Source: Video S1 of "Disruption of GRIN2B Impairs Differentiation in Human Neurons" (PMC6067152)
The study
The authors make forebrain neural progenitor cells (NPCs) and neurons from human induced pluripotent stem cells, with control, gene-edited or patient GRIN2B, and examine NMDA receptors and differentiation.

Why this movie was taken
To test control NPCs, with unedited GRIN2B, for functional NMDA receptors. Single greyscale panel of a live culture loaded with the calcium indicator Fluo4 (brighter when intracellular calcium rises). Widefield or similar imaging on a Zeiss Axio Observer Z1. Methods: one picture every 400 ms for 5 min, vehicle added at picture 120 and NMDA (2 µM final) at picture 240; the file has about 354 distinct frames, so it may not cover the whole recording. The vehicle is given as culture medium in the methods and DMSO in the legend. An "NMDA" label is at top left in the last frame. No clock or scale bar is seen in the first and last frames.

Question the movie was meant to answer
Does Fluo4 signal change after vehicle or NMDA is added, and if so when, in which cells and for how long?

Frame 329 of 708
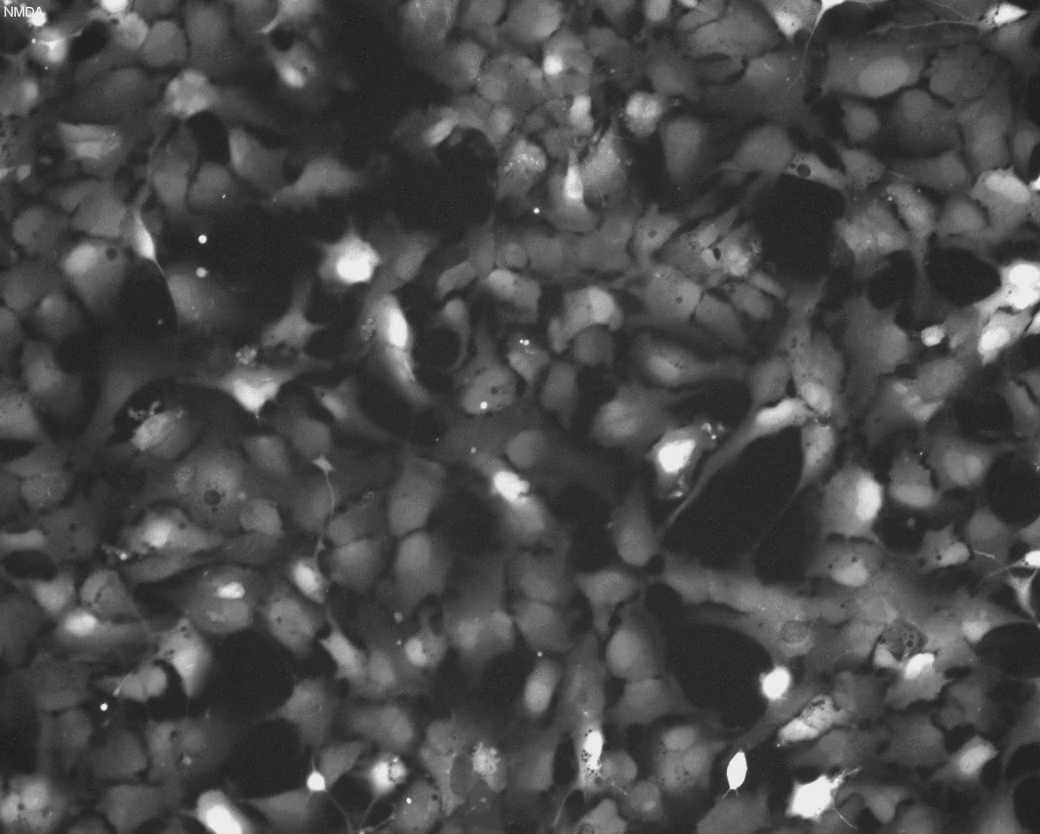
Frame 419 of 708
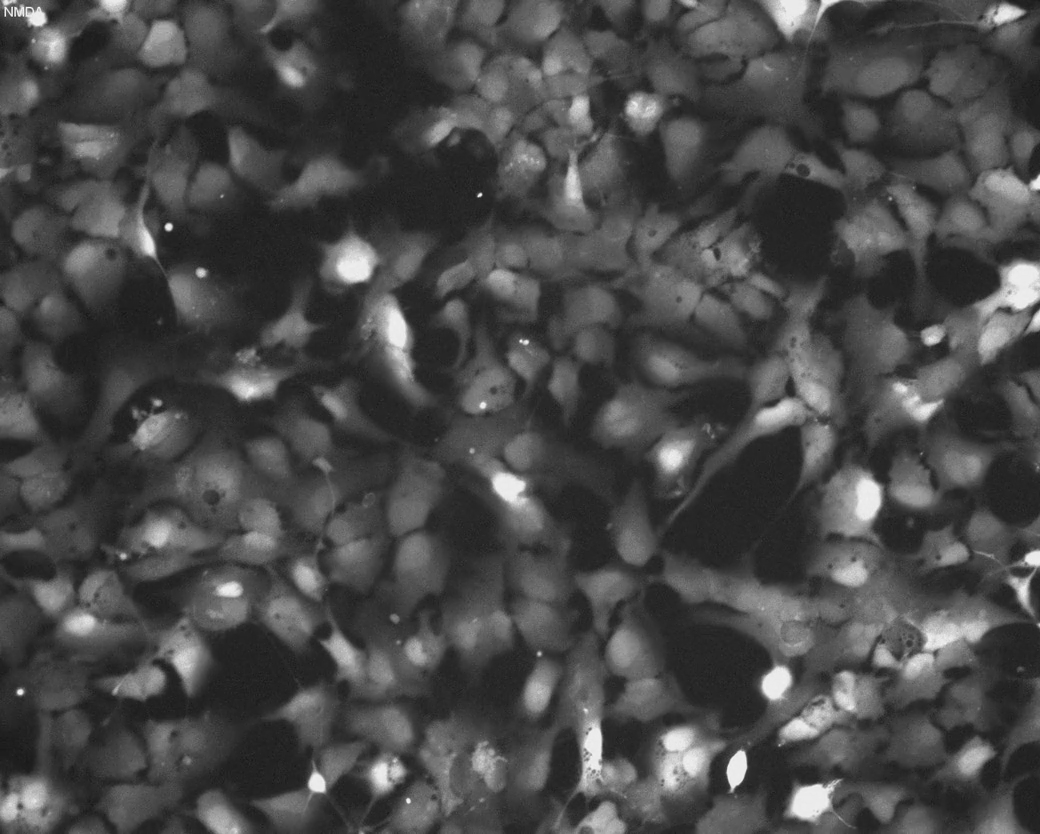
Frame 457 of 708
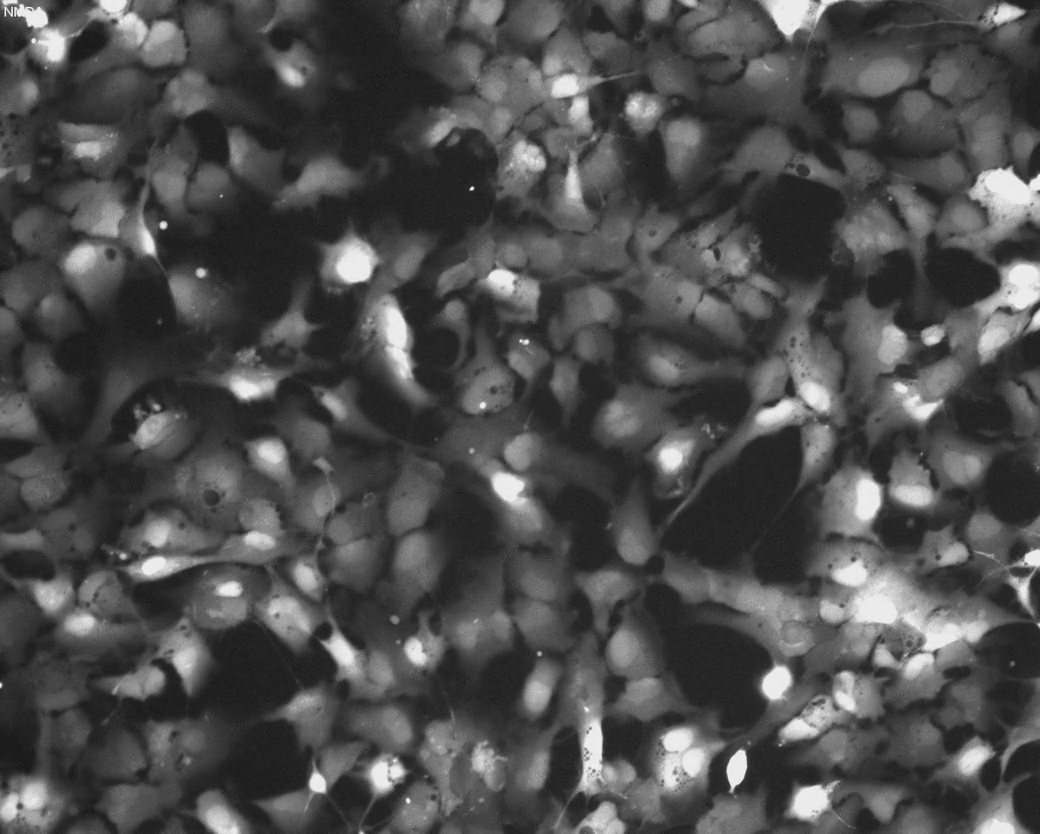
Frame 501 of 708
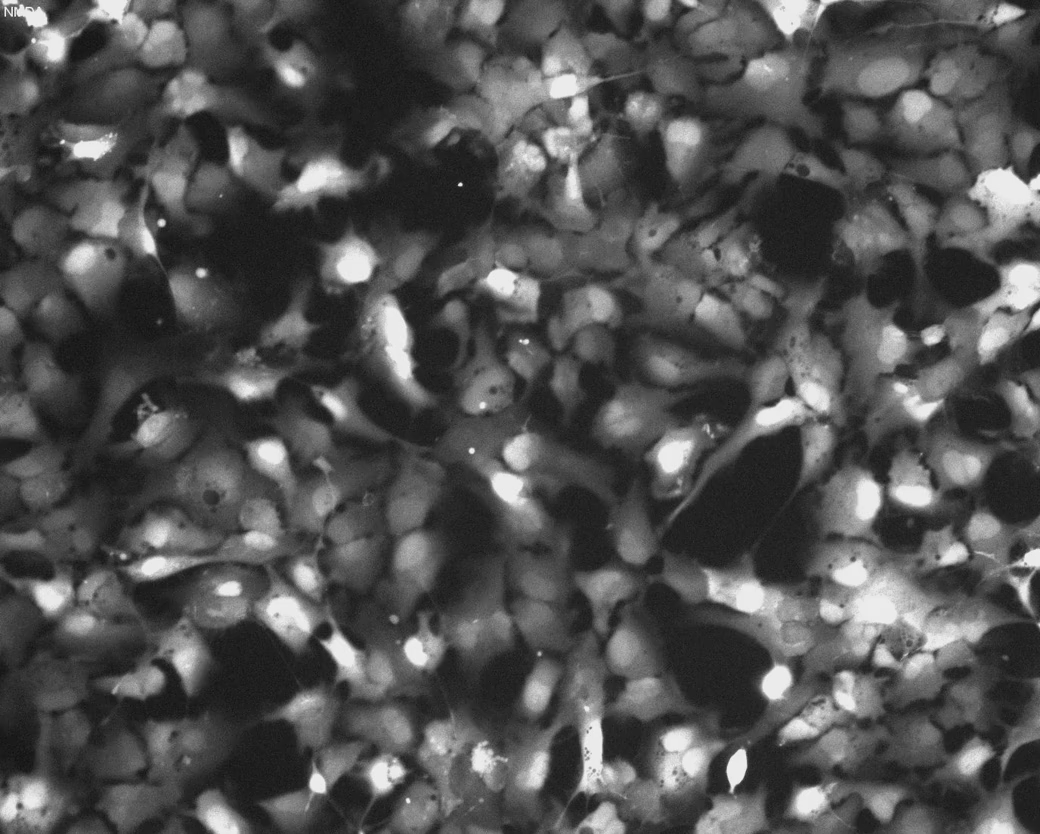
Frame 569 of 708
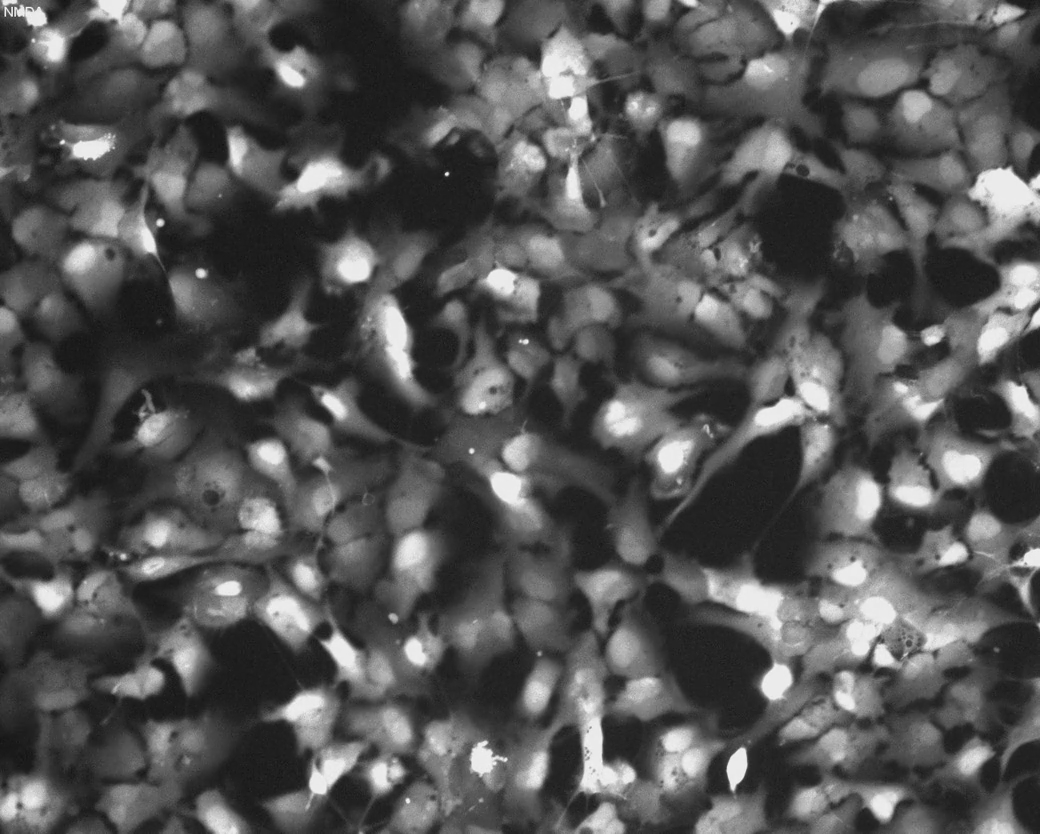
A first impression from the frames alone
Local cell-to-cell relay along a tissue strip within the apparently scattered late phase. The notes describe late recruitment without a wavefront, but this strip lights in spatial order. The broad outer cell is bright by 404-419. The flattened cell's nucleus is bright by 444 and its cytoplasm by 457. The bridge cell further along starts to rise near 464 and is saturated by 501. Activity then stops at a sharp border with the next cell, which stays dim to the end. If one frame is one picture, three adjacent cell areas are recruited over roughly 30-40 s. That is slow enough for gap-junction or ATP-mediated relay rather than electrical spread. The late phase could be several short local relays that look random across the whole field. Chance ordering among many active cells is the main rival.

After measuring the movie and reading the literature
Neighbouring cells light in turn, probably by chance
Three nearby human neural progenitor cells do brighten one after another after NMDA, but across the whole field neighbours with such delays are no more common than chance predicts, so this movie does not show a signal passing from cell to cell.

Said first: no blocker was used, so the cause is untested, and field statistics cannot rule out a rare relay.

Control human progenitors flare when NMDA is added near frame 240 and then brighten again, cell by cell, over frames 400-550. The first reader saw three cells in a strip brighten in spatial order and read it as a relay.

The order is real in this one strip: outer cell at half-rise frame 407, flattened cell 435-443, bridge cell 469-483. It survives a fold-change threshold and steepest-slope timing, and drift is under a pixel.

The relay does not follow. About 50 pixels between the flattened and bridge cells barely brighten, and three other close cells break the order: one above the flattened cell rises before it, one at its lower edge rises after the bridge, and one lower down rises early. The flattened cell had also fired fully when NMDA was added, without recruiting the bridge. Of seven other cells traced then, five showed only the step seen everywhere and two nearby did rise soon after, so this speaks against the proposed path and not against all coupling.

The deciding test is the whole field. With one point per cell and a dark gap between cells, lags of 20-45 frames, the strip's step, occur in 52 of 179 neighbour pairs against 50.9 expected. Among touching segments, ordered three-cell chains number 28 of 252 against 28.5 expected. A random triple is in order 11.5% of the time, so several such strips must exist by chance. S2 and S6 show no excess either.

Results against my reading: neighbours sharing onset within 20 frames are in excess in several versions. In this movie that is no longer significant once cells cut in pieces are merged, but the filter also drops tightly touching cells. S2 shows shared timing out to 150 pixels and S6 at 8-20 frames. So complete independence is not shown; some local or regional grouping may exist. Power was 93% when 30% of cells follow a neighbour but 38% at 15%.

The paper plots the mean late rise (Fig. 2G) and gives no order between cells; Fig. S4 shows only receptor RNA. The nearest opened paper is on astrocyte waves, several times faster.

Chance order among staggered responses fits best (about 75%); this is inferred from the lack of excess order.

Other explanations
1. Gap-junction or ATP relay along the strip (about 8%). For: real order, roughly 30-frame steps. Against: no excess of 20-45 frame lags in S1, S2 or S6, barely responsive stretch, three neighbours out of order, first firing not passed on to the bridge. Speed, using the 40 um bar of Fig. 2F (my reading, about 0.26 um/px) and 0.4 s per picture: about 1.5-2.5 um/s, below 9-23 um/s for astrocyte waves. If a picture is 1 s, as the plots' time axis suggests, slower still.
2. Local or regional clustering: touching or nearby cells share a trigger, state or drug arrival without passing a signal on (about 15%). For: short-lag excess; shared timing in S2 out to 150 px and S6 at 8-20 frames. Against in S1: not significant in the cleanest test (8-20 frames 33 v 26.0, p 0.085). It would not make the strip's 30-frame steps.
3. Drug front across the field (about 1%). Against: no trend in S1.
4. Image artefact (about 1% for the order). Against: sub-pixel drift, no duplicate kept frames; the one bad line is frame 441, y = 250, outside the strip. Clipping affects the nucleus timing only.

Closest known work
Nearest: PMC5640625 (opened, passages): cultured astrocytes, calcium rise passes between neighbours after touch, 22.6 um/s near by gap junctions, 9.3 um/s further out by ATP. Same: neighbouring cells rise in turn. Differs: imposed trigger, pharmacology, several-fold faster. What is left as new: nothing established; an unproven slow version in human progenitors.
PMC4701926 (opened, passages): laser-evoked calcium waves in rodent embryonic cortex; 119 um/s in control; cites Weissman 2004 for radial-glia waves with ATP release.
PMC8661903 (opened, passages): human iPSC neurons, NMDA-evoked Fluo-4 rise, images every 1-3 min, too slow to see order.
PMC2655299, PMC11203596 (openings only): connexins and gap junctions in postnatal progenitors.

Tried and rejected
A check: first segmentation (266 pieces) cut cells up and included drifting debris and the line at y = 250; very strong short-range synchrony, not used. A check: amplitude-merged; merged out the strip itself; 20%-rise chains 26 v 12.8 (p 0.004) but half-rise chains 14 v 11.1 (p 0.27). Many of its 18 synchronous pairs look like one cell cut in two, a few like true neighbours (by eye). A check: local background subtraction, two mergings, planted relays; the two mergings disagree by steepest slope. A check: event pairs, inconsistent weak excess. A check: smaller pieces that include the strip, but the flattened cell still counts four times and the bridge twice. A check: one point per cell with a dark gap, the cleanest, though its picture shows at least one debris track among the pairs. Many tests and bins were run; p values are uncorrected. A check ran out of memory, redone in a check.

